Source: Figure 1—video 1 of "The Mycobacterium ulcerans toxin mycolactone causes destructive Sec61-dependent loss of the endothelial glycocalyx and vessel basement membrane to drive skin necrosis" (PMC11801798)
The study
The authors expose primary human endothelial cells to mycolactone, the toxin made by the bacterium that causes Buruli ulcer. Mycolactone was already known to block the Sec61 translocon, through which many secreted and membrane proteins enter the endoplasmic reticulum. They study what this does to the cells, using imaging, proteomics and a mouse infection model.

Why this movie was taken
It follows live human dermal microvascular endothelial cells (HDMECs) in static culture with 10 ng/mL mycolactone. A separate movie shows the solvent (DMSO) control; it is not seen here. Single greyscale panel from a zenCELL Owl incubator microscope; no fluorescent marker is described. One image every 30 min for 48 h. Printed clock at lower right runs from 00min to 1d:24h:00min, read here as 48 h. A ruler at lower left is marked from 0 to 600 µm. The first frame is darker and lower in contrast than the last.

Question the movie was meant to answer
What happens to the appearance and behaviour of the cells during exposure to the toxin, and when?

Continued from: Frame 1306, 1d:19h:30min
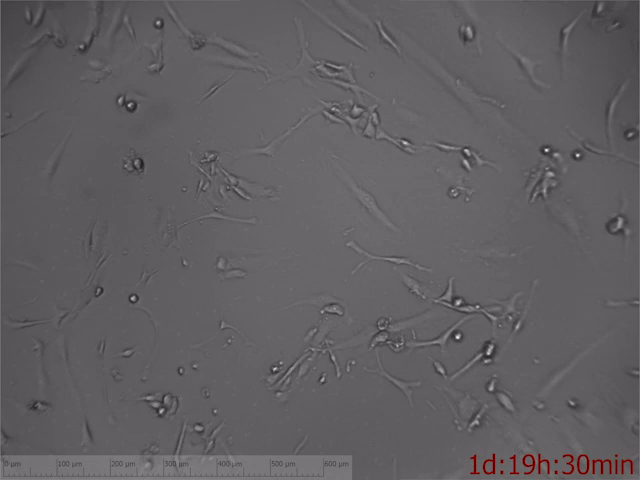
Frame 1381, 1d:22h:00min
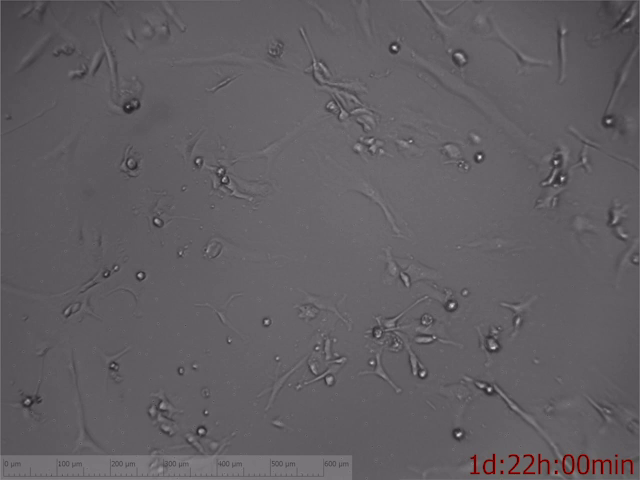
The endothelial cells are tipping further toward contraction at 46 hours: linked groups come apart into compact clusters and more rounded cells stand alone, although spreading still works. The top-centre chain shortens, then breaks by 46 h into a bundle, a clump and isolated round bodies. Beside the presumed corpse, the branched strand collapses within an hour into rounded and granular bodies. Such stepwise failure fits steady actomyosin pull on junctions and matrix adhesions that Sec61-dependent synthesis no longer renews, though death could explain some of it.

Left of centre, a slim cell joined to a round body shortens between 44.5 and 45.5 h, until only a faint tail remains. The blebbed cluster at left becomes a round body with ragged remnants and does not re-extend, favouring death.

Recovery continues elsewhere: a cell rounded from 44.5 to 45.5 h seems to flatten by 46 h, and at lower right a cell stretches over 200 µm. At upper right one broad, flat cell spans more than 300 µm, so at least some cells keep strong matrix grip. The central flat spindle stays attached.

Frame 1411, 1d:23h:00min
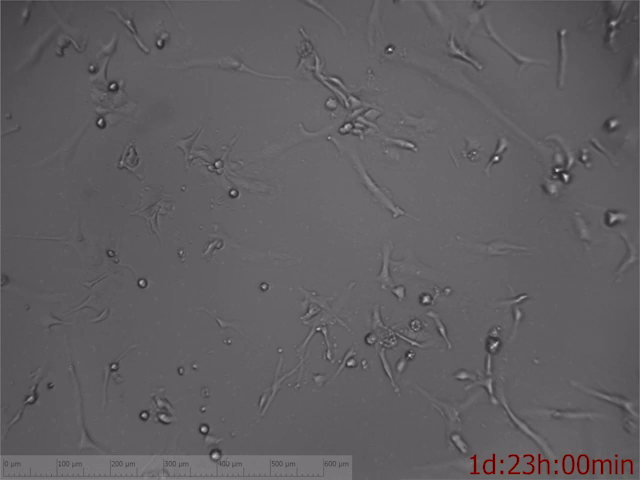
Some endothelial cells regain a spread shape between 46 and 47 hours, but as many others stay round, so the population is not swinging back. Near the top right, a compact, refractile cell tapers and becomes a ragged, spread cell by 47 h. Left of centre, the round body is gone, and the ragged cell under it has spread into a branched shape. The round body among ragged remnants at left becomes an irregular cell by 46.5 h, which weakens my reading of death. Actin protrusion and some matrix grip therefore remain, but the recovered cells stay thin and jagged, as poorly renewed Sec61-dependent adhesion and matrix proteins could produce.

Contacts also re-form. At lower right, a thick strand now runs from the presumed corpse to the tip of the long cell, showing how live neighbours can hold and pull it. The top-centre clump rejoins its bundle.

Losses continue. At the right edge, a long process disappears by 47 h, leaving its round end isolated, so retraction or broken anchorage is likely there. The central spindle also narrows.

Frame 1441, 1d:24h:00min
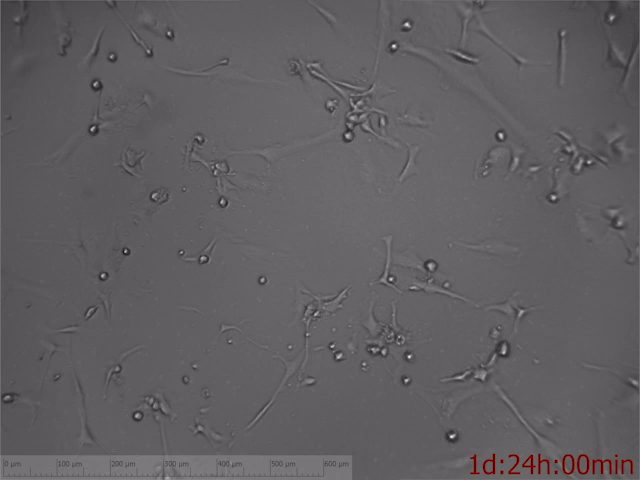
At 48 hours the endothelial cells remain motile and partly attached, but few keep a spread shape. The top-right cell that had just recovered narrows into a refractile rod by 47.5 h. A ragged, spread cell left of centre compacts into a blebbed body by 48 h. The central spindle, long one of the steadiest flat cells, loses its form within 30 minutes and leaves only a faint trace. In the knot, spindles give way to round bodies.

Grip and contact still re-form: near the knot, a spindle lengthens until its tip meets a branched neighbour. At upper right, a clump opens into a broader, curved cell. A flat spindle right of centre and the very long flat cell at upper right stay attached.

Compared with the first hours, more cells are thin, separate or rounded: compact, dark-edged bodies number over thirty, against about five in the first few hours, without mass detachment. Actomyosin outpulling adhesion and matrix proteins no longer renewed through Sec61 could explain this delayed, uneven change. No protein is measured here, so the cause remains an inference.

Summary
Endothelial cells stay flat by balancing actomyosin tension against integrin grip on a matrix they secrete, and by holding neighbours through junctions. Blocking Sec61 should stop renewal of many of these proteins without removing existing copies, so effects should lag. For the first 10.5 h, attached cells still rounded, split and respread: twelve clear doublets appeared, and none as clear afterwards. From 7–11 h, more cells looked like slim, separate spindles and the first cells blebbed, about when thrombomodulin, a Sec61 client, falls in this cell type (by 8 h, PMC4504485). By 16.5 h local alignment had loosened. By 31.5 h, ragged clumps and cells rounded on thin tethers were common. Cells then alternated between contraction and re-extension; a cord about 300 µm long at 40.5 h had split along half its length by 41.5 h. Compact, dark-edged bodies rose from about 5 in the first hours to about 20 at 24 h and over 30 at 48 h. Failing matrix and junction renewal probably tips the balance toward contraction: VE-cadherin does fall in these cells within 24 h (PMC4504485, PMC8846541). Mycolactone is also reported to act on actin through WASP (PMC4125307), so Sec61 may not be the only route.

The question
The movie largely answers it. Cells in mycolactone divided and respread early, lost visible division after 10.5 h, were slimmer and less aligned by 11–16.5 h, clumped, tethered or rounded by 31.5 h, and isolated or rounded in large part at 48 h. Motility and traction persisted, recovery was frequent but brief, and there was no mass detachment. In the paper's solvent movie, cells fill the field as flat, aligned neighbours, divide up to 46.5 h, and show about 3 compact bodies early and 12 late, so the toxin is the likely cause; this compares one field with another. Some blebbing occurs in solvent too. The dim first frame makes starting spread hard to judge. Without markers, neither death nor Sec61-dependent loss is shown.

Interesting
1. Live cells probably towed a dark, round body, presumed dead. It moved about 70 µm between 9 and 10 h, stayed put until 27 h, moved about 110 µm by 28.5 h and further by 31.5 h, then came back to within about 50 µm of its 27 h place. A back-and-forth path with neighbours attached fits pulling better than crawling. Confidence is fairly high for towing, low for engulfment. Test with a viability dye, labelled membranes and myosin inhibition.

2. Blebbing and rounding were often reversible and very uneven; one rosette at 31 h gave way to a smooth, slim body within 30 minutes, and a flat cell over 300 µm long survived to 48 h. Cells may be losing anchorage rather than dying: at a similar dose viability held to 48 h and apoptosis came from day 3 (PMC4504485). Confidence is moderate, because 30-minute intervals could confuse identities. Test with a caspase reporter and replating on laminin or fibronectin.

3. Visible divisions stopped while cells were still attached. Cells past G2 may have finished mitosis while others stalled; G0/G1 arrest is known in fibroblasts (PMC4125307). Confidence is moderate, since rising contrast could hide doublets. Test with a cell-cycle reporter and with cells carrying mycolactone-resistant Sec61.

